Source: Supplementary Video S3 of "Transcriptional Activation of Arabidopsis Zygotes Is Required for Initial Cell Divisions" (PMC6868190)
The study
The authors ask whether Arabidopsis zygotes and early embryos are transcriptionally active and whether they need that activity. They immunostain eggs and zygotes, and also film embryos inside cultured seeds with or without inhibitor drugs.

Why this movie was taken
It is the no-drug condition, for comparison with drug-treated seeds. Seeds were isolated from self-pollinated siliques and cultured in N5T (Nitsch medium with 5% trehalose). The embryo carries two reporters driven by the embryo-specific WOX2 promoter: H2B-GFP (green, nuclei) and tdTomato-RCI2b (red, plasma membrane). Single panel. Spinning-disc confocal; each frame is a maximum projection of 10 planes 1 µm apart, with contrast and brightness adjusted for each channel. The printed clock is hours:minutes after incubation, from 01:00 to 23:30; 46 frames, which fits one every 30 min. Scale bar 50 µm.

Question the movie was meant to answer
Do the cells of an embryo in a seed cultured without drugs divide during the recording and, if so, when and where?

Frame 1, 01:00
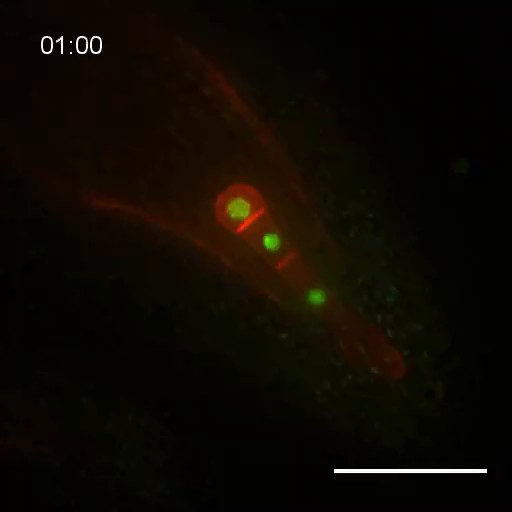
This young Arabidopsis embryo sits in the narrow micropylar end of the seed, and so far it has three cells in a single file. The zygote divides asymmetrically, giving a small apical cell that founds the embryo proper and a long basal cell that divides transversely to build the suspensor, the stalk that anchors the embryo and helps supply it. In normal development the apical cell next switches to longitudinal division, two rounds of which make a four-cell embryo proper, while the suspensor keeps adding cells in file.

Here the apical cell is still undivided: it is a dome about 16 µm across, with one large round H2B-GFP nucleus. The basal lineage has already divided once, since two smaller nuclei lie below, separated by a cross-wall. tdTomato-RCI2b is brightest at the two cross-walls, where neighbouring plasma membranes lie back to back and are seen edge-on. The lowest cell stretches toward the micropyle. All three nuclei look compact and rounded, so none is evidently in mitosis. The faint lines flanking the embryo probably mark the embryo sac boundary.

WOX2-driven reporters are present in all three cells, though stable protein could outlast transcription. Without inhibitors, the film tests whether this embryo keeps dividing, setting the baseline for drug-treated seeds.

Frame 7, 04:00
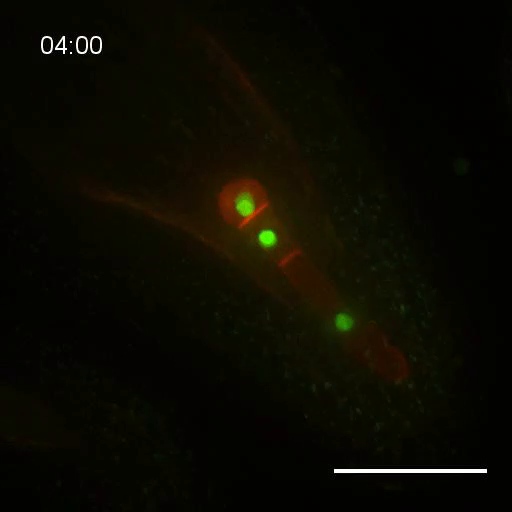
The apical cell has probably made its first longitudinal division. Its large, grainy nucleus shrank to a tight speckled cluster by 01:30, as expected for condensed mitotic chromosomes, and from about 02:30 two unequal H2B-GFP masses overlap there, the brighter one nearer the cross-wall. Daughter nuclei stacked mostly in depth would look like this. The new wall would then lie nearly face-on, which would explain why no edge-on membrane line crosses the dome; one lobed nucleus remains possible. The grainy chromatin at 01:00 may therefore have been prophase, which my earlier note did not consider.

The suspensor lineage has not divided: it still has two nuclei and one cross-wall. The upper nucleus has brightened, perhaps through H2B-GFP accumulation, although focal depth could contribute. The basal nucleus moves back and forth, ending about 12 µm nearer the micropyle while its upper wall barely shifts, so it is travelling inside its long cell, probably on cytoskeletal tracks around a vacuole.

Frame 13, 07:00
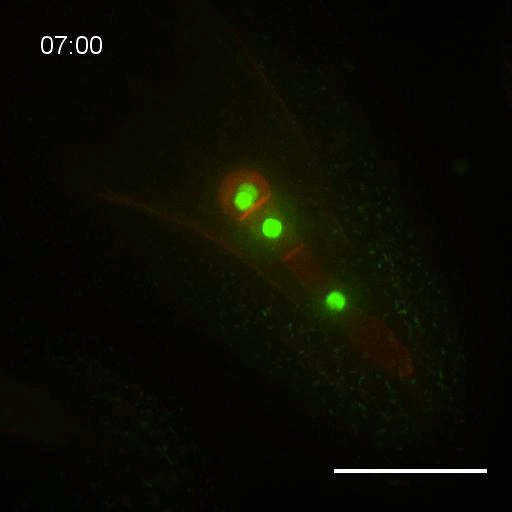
The embryo appears to be in interphase, with no new division in these three hours. The two apical H2B-GFP masses, nearly merged around 06:00, are by 07:00 two overlapping round bodies of unequal brightness, offset obliquely. That strengthens the case for two daughter nuclei at different depths rather than one lobed nucleus, although still no edge-on membrane shows the wall between them.

H2B-GFP rises in all three tiers, about 1.5-fold in the apical pair and roughly twofold in the basal nucleus, and the upper suspensor nucleus swells from about 5.3 to 6.6 µm. Histone loading onto replicating DNA, with continued reporter synthesis, would do this as cells prepare to divide. Faint signal from the surrounding seed tissue in the same channel rises far less, so a general gain in brightness cannot explain it all, but focal drift could contribute, and the brightest nuclei are saturated, which hides part of their rise.

The basal nucleus reverses its earlier travel, moving from roughly 27 to 20 µm from its upper wall within the first hour, then hovering. This repositioning might precede the next transverse division, but its chromatin shows no clear mitotic figure.

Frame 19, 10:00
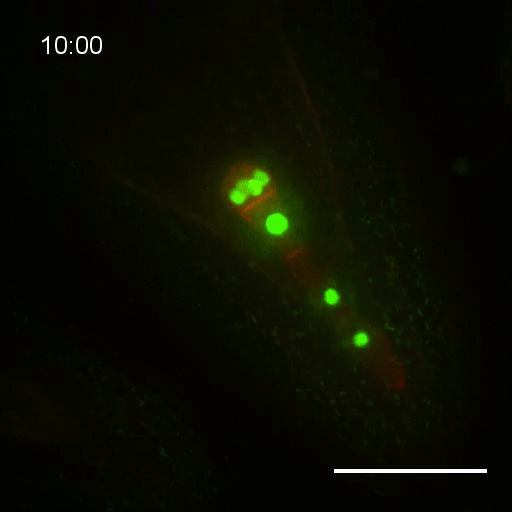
The embryo proper has reached the four-cell stage, and the basal-most suspensor cell has divided too, giving seven nuclei in all. The two apical nuclei still overlap at 08:30, but by 09:00 they have given way to several smaller H2B-GFP bodies, and four can be traced by 09:30, two brighter and two dimmer. Both apical cells therefore divided almost together, roughly 6.5 to 7 hours after the first apical division, which this outcome now effectively confirms. The new walls remain unresolved, but the nuclear arrangement fits a second longitudinal division.

At 09:00 the basal cell shows a metaphase-like plate lying across the embryo axis, within a diffuse halo that is probably unbound H2B-GFP released at nuclear envelope breakdown. Its daughters separate along the axis, from about 11 µm apart at 09:30 to 17 µm at 10:00, as expected for transverse division, which lengthens the suspensor file.

The upper suspensor nucleus enlarges without dividing, perhaps in G2, so division is not synchronous across the whole embryo.

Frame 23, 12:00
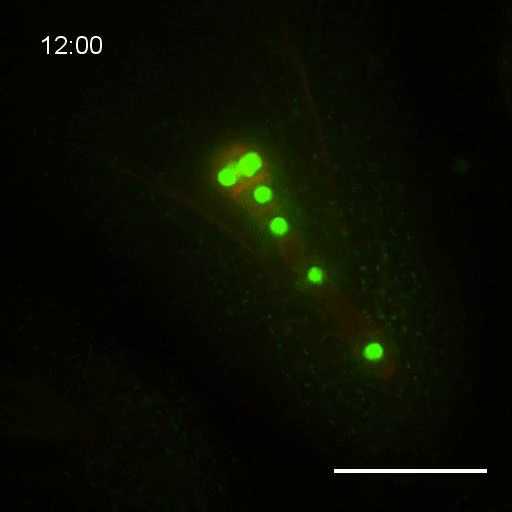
The upper suspensor cell has now divided too, so the embryo reaches eight nuclei: four in the embryo proper and four in a single-file suspensor. Its nucleus, about 7 µm across at 10:00, supports the earlier G2 guess. By 10:30 it has collapsed into a compact mass lying across the embryo axis, with diffuse H2B-GFP around it, consistent with metaphase after nuclear envelope breakdown. Two round daughters sit 6 µm apart along the axis at 11:00 and about 11.5 µm apart by 11:30, then hold that spacing. The division was therefore transverse, though its new wall is not clearly resolved. It came about 1.5 hours after the basal cell's mitosis, so each suspensor cell seems to keep its own timing.

The basal daughters do not simply drift apart: they move from 17 to about 27 µm apart by 10:30, draw back to about 24 µm, then reach roughly 31 µm at 12:00. Such reversals fit nuclei migrating within long cells better than cell elongation. The embryo-proper nuclei enlarge and overlap more in projection, as expected for early interphase, and none is evidently dividing.

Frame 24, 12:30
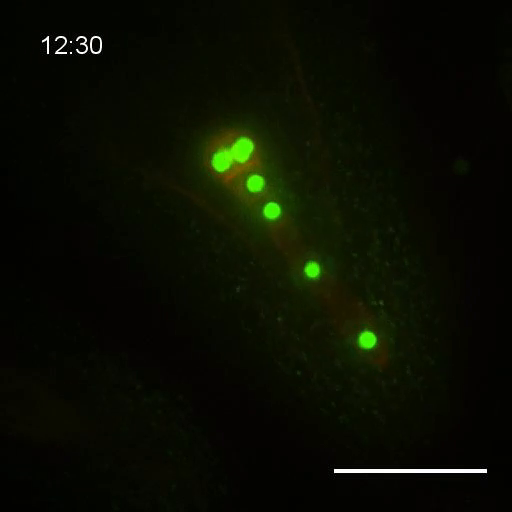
The embryo stays in interphase at eight cells: no H2B-GFP nucleus condenses into a plate or splits. All four suspensor nuclei are compact and rounded, and the upper basal daughter, slightly irregular at 12:00, is now smoothly round, which fits a nucleus settling after mitosis. The embryo-proper nuclei still overlap in projection, so their count rests on the earlier frames.

The whole embryo shifts by about 4–5 µm together with the flanking embryo sac boundary, so this is mainly the seed moving. Once that is discounted, the upper basal daughter's nucleus has travelled 2–3 µm toward the micropyle: its gap to the nucleus above widens from about 20 to 23 µm, while the gap below narrows from 31 to 29 µm. The separation of the basal daughters has therefore stopped, and small reversible nuclear movements, probably driven by the cytoskeleton, continue. The embryo's length barely changes, so there is no clear elongation over this half hour.

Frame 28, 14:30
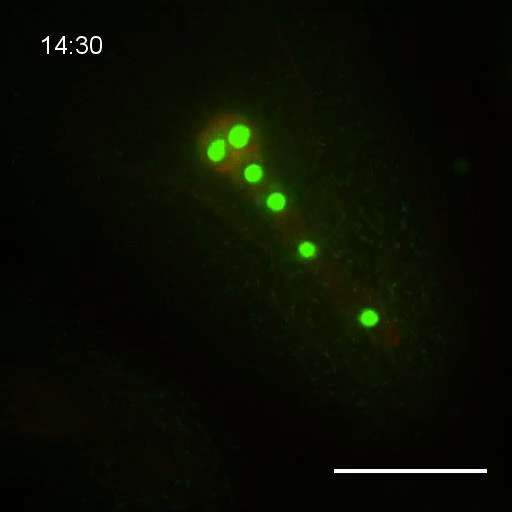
The embryo stays in interphase at eight cells: no H2B-GFP nucleus collapses into a plate or splits. The embryo-proper cells are about five hours past their last mitosis. Their previous cycle took 6.5 to 7 hours, so they could still be replicating DNA or growing. Only two bright nuclear bodies stand out, with dimmer partners partly showing at 14:00, which fits two pairs of nuclei overlapping in depth rather than nuclear loss.

The suspensor nuclei are the active part. The upper pair's spacing swings between about 10 and 16 µm, while the gap to the next nucleus down goes from 23 to 17, back to 24, then to 19 µm. Whole-seed drift cannot change these spacings, so nuclei are shuttling within their cells, probably on cytoskeletal strands. This weakens any reading of such movement as a sign of imminent division.

A faint tdTomato-RCI2b line between the upper pair at 13:00 probably marks their new cross-wall, previously unresolved. The embryo shows no clear elongation.

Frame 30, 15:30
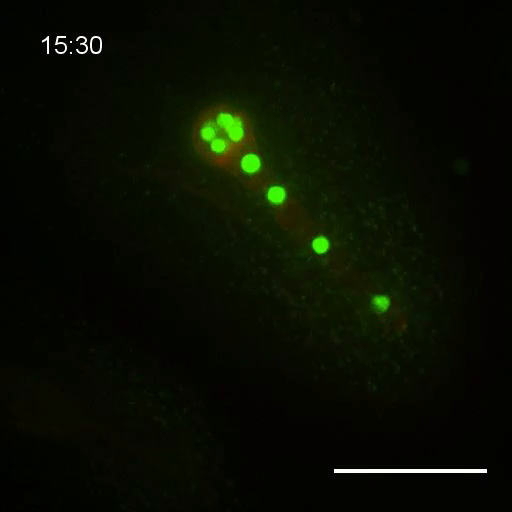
The embryo proper is making its third round of division, probably from four cells to the octant stage. The two H2B-GFP masses seen at 14:30 break up into smaller bodies. One side has already split by 15:00, while the other still holds a compact, irregular mass that becomes two separate nuclei by 15:30, so the cells divide within about half an hour of each other. The two clearest pairs each sit about 5 µm apart along the embryo axis, which points to transverse division. In normal development this switch from longitudinal walls creates the upper and lower tiers. Dimmer bodies behind them bring the traceable count to about six, so all eight nuclei are not yet confirmed. The cycle took about 6 hours, close to the previous one.

The basal-most suspensor nucleus, smoothly round at 15:00, turns mottled and less bright by 15:30. It last divided about 6.5 hours ago, so it is probably entering mitosis, though focal drift could also dim it. The other three suspensor nuclei stay round and undivided.

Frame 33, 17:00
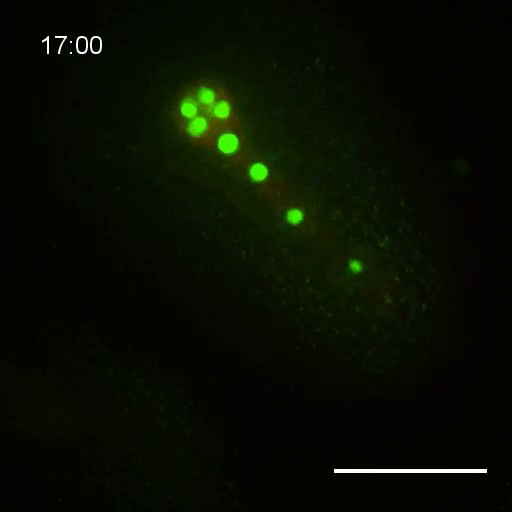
The embryo proper has come out of its third division round and is settling into interphase, with no further division visible. The two clearest daughter pairs move apart along the embryo axis, from about 5 to nearly 7 µm, and stay round, as expected when nuclei re-form either side of new transverse walls. A dim body behind the front nuclei at 16:00–16:30 and an elongated, probably doubled outline at 17:00 support a second layer of nuclei, but all eight octant nuclei still cannot be counted.

My guess that the basal-most suspensor cell was entering mitosis is not supported: no plate or second nucleus appears, and one small, dim nucleus remains. The nucleus above it also dims from 16:00, so this end is probably leaving the imaged depth; a hidden daughter is possible. Such rapid fading is unlikely to mean WOX2 shutdown, because histone-bound H2B-GFP is normally stable.

The upper two suspensor nuclei stay round and undivided. The uppermost, which would normally become the hypophysis, remains the largest, perhaps nearing its next division.

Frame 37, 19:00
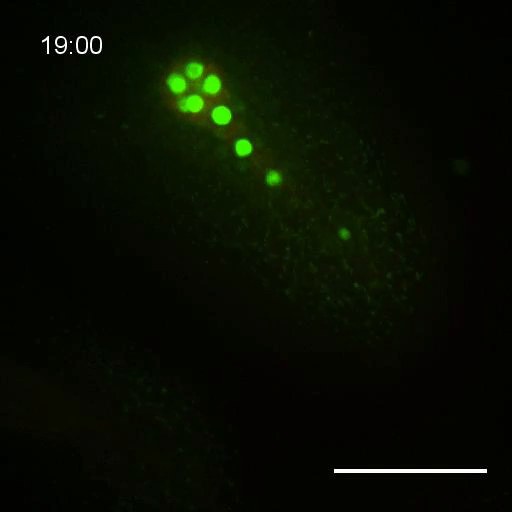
The embryo remains in interphase, with no nucleus condensing into a plate or splitting. The embryo-proper cells are about 3.5 to 4 hours past their third division, too early for another if they keep a roughly 6-hour cycle. Their H2B-GFP nuclei stay round and spread slightly apart; at 19:00 the most apical one has a darker centre, probably its nucleolus, which would exclude chromatin and fits interphase. From 18:00 a dimmer nucleus emerges from behind the front one beside the suspensor, and another doubles the apical one above it. This supports the octant reading, although still only about six nuclei are traceable.

The suspensor now appears slower: its upper pair has gone about 8.5 hours without visible division. The uppermost nucleus is still the largest, so late interphase remains possible. The third nucleus moves closer to the second, from about 19 to 14 µm, while its gap to the basal one swings between 21 and 33 µm, again indicating nuclear shuttling. Dimming of the lower two could reflect depth, so a hidden division there cannot be excluded.

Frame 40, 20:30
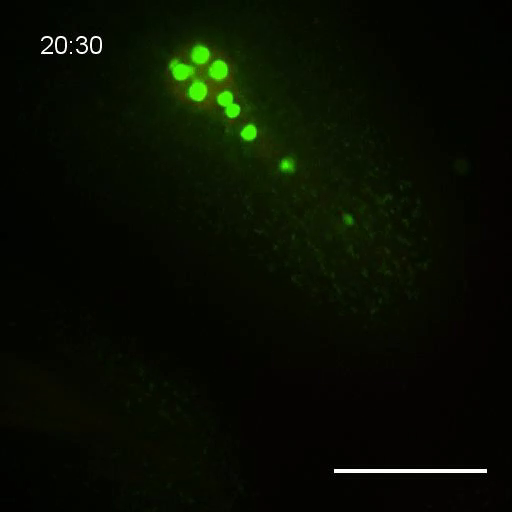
The uppermost suspensor cell has divided, lengthening the file to at least five visible nuclei. Its large, slightly angular H2B-GFP nucleus is still single at 20:00; by 20:30 two smaller, similar daughters lie 4–5 µm apart, roughly along the axis. The division is therefore probably transverse, although mitosis fell between frames and no new wall is resolved. This supports the late-interphase guess and gives a cycle of about 9.5 hours, longer than the embryo proper's roughly 6. The similar daughters fit ordinary suspensor growth better than the later asymmetric hypophysis division, so the upper daughter is now the likely future hypophysis.

One embryo-proper cell deeper in the embryo has probably divided too. Until 20:00 a single dim nucleus shows at the edge of a front upper-tier nucleus; at 20:30 two smaller dim bodies take its place, about 6 µm apart on opposite sides of that front nucleus, one toward the embryo surface and one toward its centre. That is how radial daughters of a hidden upper-tier cell would look, and it may open the fourth round; nuclei shifting in depth remain possible. The front nuclei are all still single.

The lowest nucleus nearly vanishes at 20:00, then returns, which favours depth changes over reporter loss. The third is briefly elongated but remains single.

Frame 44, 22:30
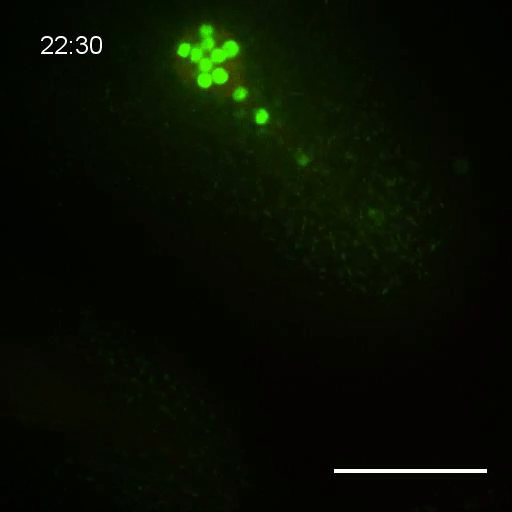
The near cells of the embryo proper make their fourth round of division, and the daughters separate radially, giving an inner and an outer nucleus. In normal development these periclinal divisions turn the octant into the 16-cell dermatogen embryo (PMC6386405), setting the outer protoderm apart from the inner cells. Among the near cells the lower tier goes first: one H2B-GFP nucleus is paired by 21:00 and its neighbour by 21:30. The upper-tier nuclei follow; the most apical one is small and compact at 22:00, perhaps condensed, and both are clearly paired by 22:30, leaving four inner nuclei ringed by four outer ones. The far cells and the new walls remain unresolved. The cycle lasts about 6 hours in these lower-tier cells and 7 to 7.5 in the upper ones.

The front upper-tier nucleus that had dim bodies on both sides at 20:30 stays single until after 22:00, so those bodies were not its own daughters. If they came from a cell behind it, an upper-tier cell divided before the lower tier, and the order seen here holds only for the near side.

The newest suspensor daughters part from 4–5 to about 9 µm, and the upper one, the likely future hypophysis, now lies against the lower tier. The lower suspensor nuclei shuttle and fade without visibly dividing.

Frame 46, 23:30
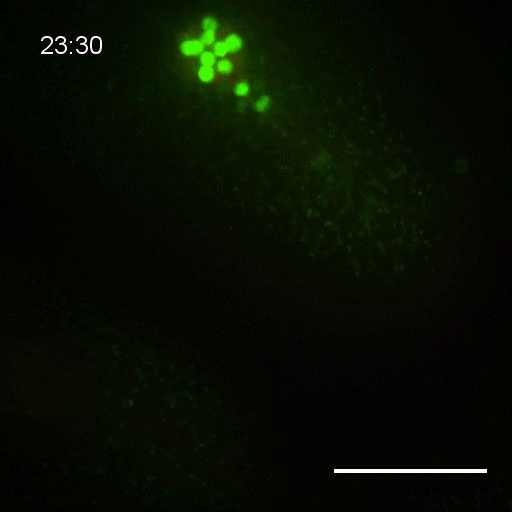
The embryo proper has finished its fourth division round and is back in interphase: all four inner–outer H2B-GFP pairs persist about 3–5 µm apart, and no new plate or split appears there. The hypophysis candidate stays about 9 µm from its sister and also looks undivided; it dims slightly, which could be depth.

Below it, nuclei keep moving within the suspensor. The second stalk nucleus shifts toward the embryo, so the gap to the next one down widens from about 20 to 27 µm. By 23:30 this second nucleus is elongated and uneven. It last divided 12.5 hours ago, so early mitosis is possible, but so is stretching during migration. The next nucleus briefly has a dim neighbour, then blurs; division there is unproven, and the basal-most nucleus is nearly lost from view.

Without drugs, then, this embryo went from three cells to a probable 16-cell embryo proper, dividing every 6–7 hours, while its suspensor divided less often and out of step.

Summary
The early Arabidopsis embryo divides labour between an apical lineage, which builds the embryo proper, and a basal lineage, which builds the suspensor stalk. This embryo began at 01:00 with three cells in file: one apical and two suspensor cells. The apical cell divided around 01:30–02:30, probably longitudinally and partly in depth. Its daughters gave four traceable nuclei by 09:30. At 15:00–15:30 these cells divided along the embryo axis, probably forming the octant's two tiers. From 21:00 to 22:30 the near cells divided radially, perhaps preceded by a hidden upper-tier cell at 20:30. Four inner–outer nuclear pairs remained by 23:30, as expected for half of a 16-cell embryo proper.

The suspensor kept separate timing. The basal cell divided at 09:00–09:30, the upper cell at 10:30–11:00, and the uppermost daughter at 20:00–20:30, all along the axis. Nuclei moved back and forth within the long stalk cells between divisions. Placing new walls relies mostly on nuclear arrangement, because tdTomato-RCI2b marked few of them clearly.

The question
Yes, cells in this drug-free seed divided repeatedly, in both lineages and until about an hour before the end. The movie answers this clearly. When and where are answered well for the visible nuclei: compare 01:00 (three nuclei) with 10:00 (four in the embryo proper, three in the suspensor), 19:00 (two tiers) and 23:30 (inner–outer pairs). The metaphase-like plates at 09:00 and 10:30 are the most direct evidence of mitosis.

The answer is partial for total cell number, because far-side nuclei overlap and the lower suspensor fades, and for exact wall planes. One embryo cannot show typical timing, whether transcription is required, or what the drugs do.

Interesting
1. The embryo proper cycled roughly every 6–7.5 hours, whereas one suspensor cell took about 9.5 hours. This could reflect lineage-specific control of G1 or G2. I am confident of the difference here, but not that it is general. Tracking many embryos with S-phase and G2/M reporters would test it.

2. In the fourth round, the near lower-tier cells divided about an hour before the near upper-tier cells. Tier identity, perhaps through auxin or proximity to the suspensor, might set this order. The order is clear only for those four cells: paired dim bodies at 20:30 suggest that a hidden upper-tier cell went earlier still, so cell-to-cell variation could explain it equally well. Deeper, faster imaging of many embryos with tier markers would decide whether tier matters, before testing auxin-response mutants.

3. Suspensor nuclei shuttled reversibly over many micrometres, including long stretches without visible division. They may ride actin strands around vacuoles, and might be positioned before mitosis. The movement is well supported, since internuclear gaps changed, but its mechanism is a guess. Actin, microtubule and vacuole markers, with low-dose latrunculin or oryzalin, would separate these possibilities.

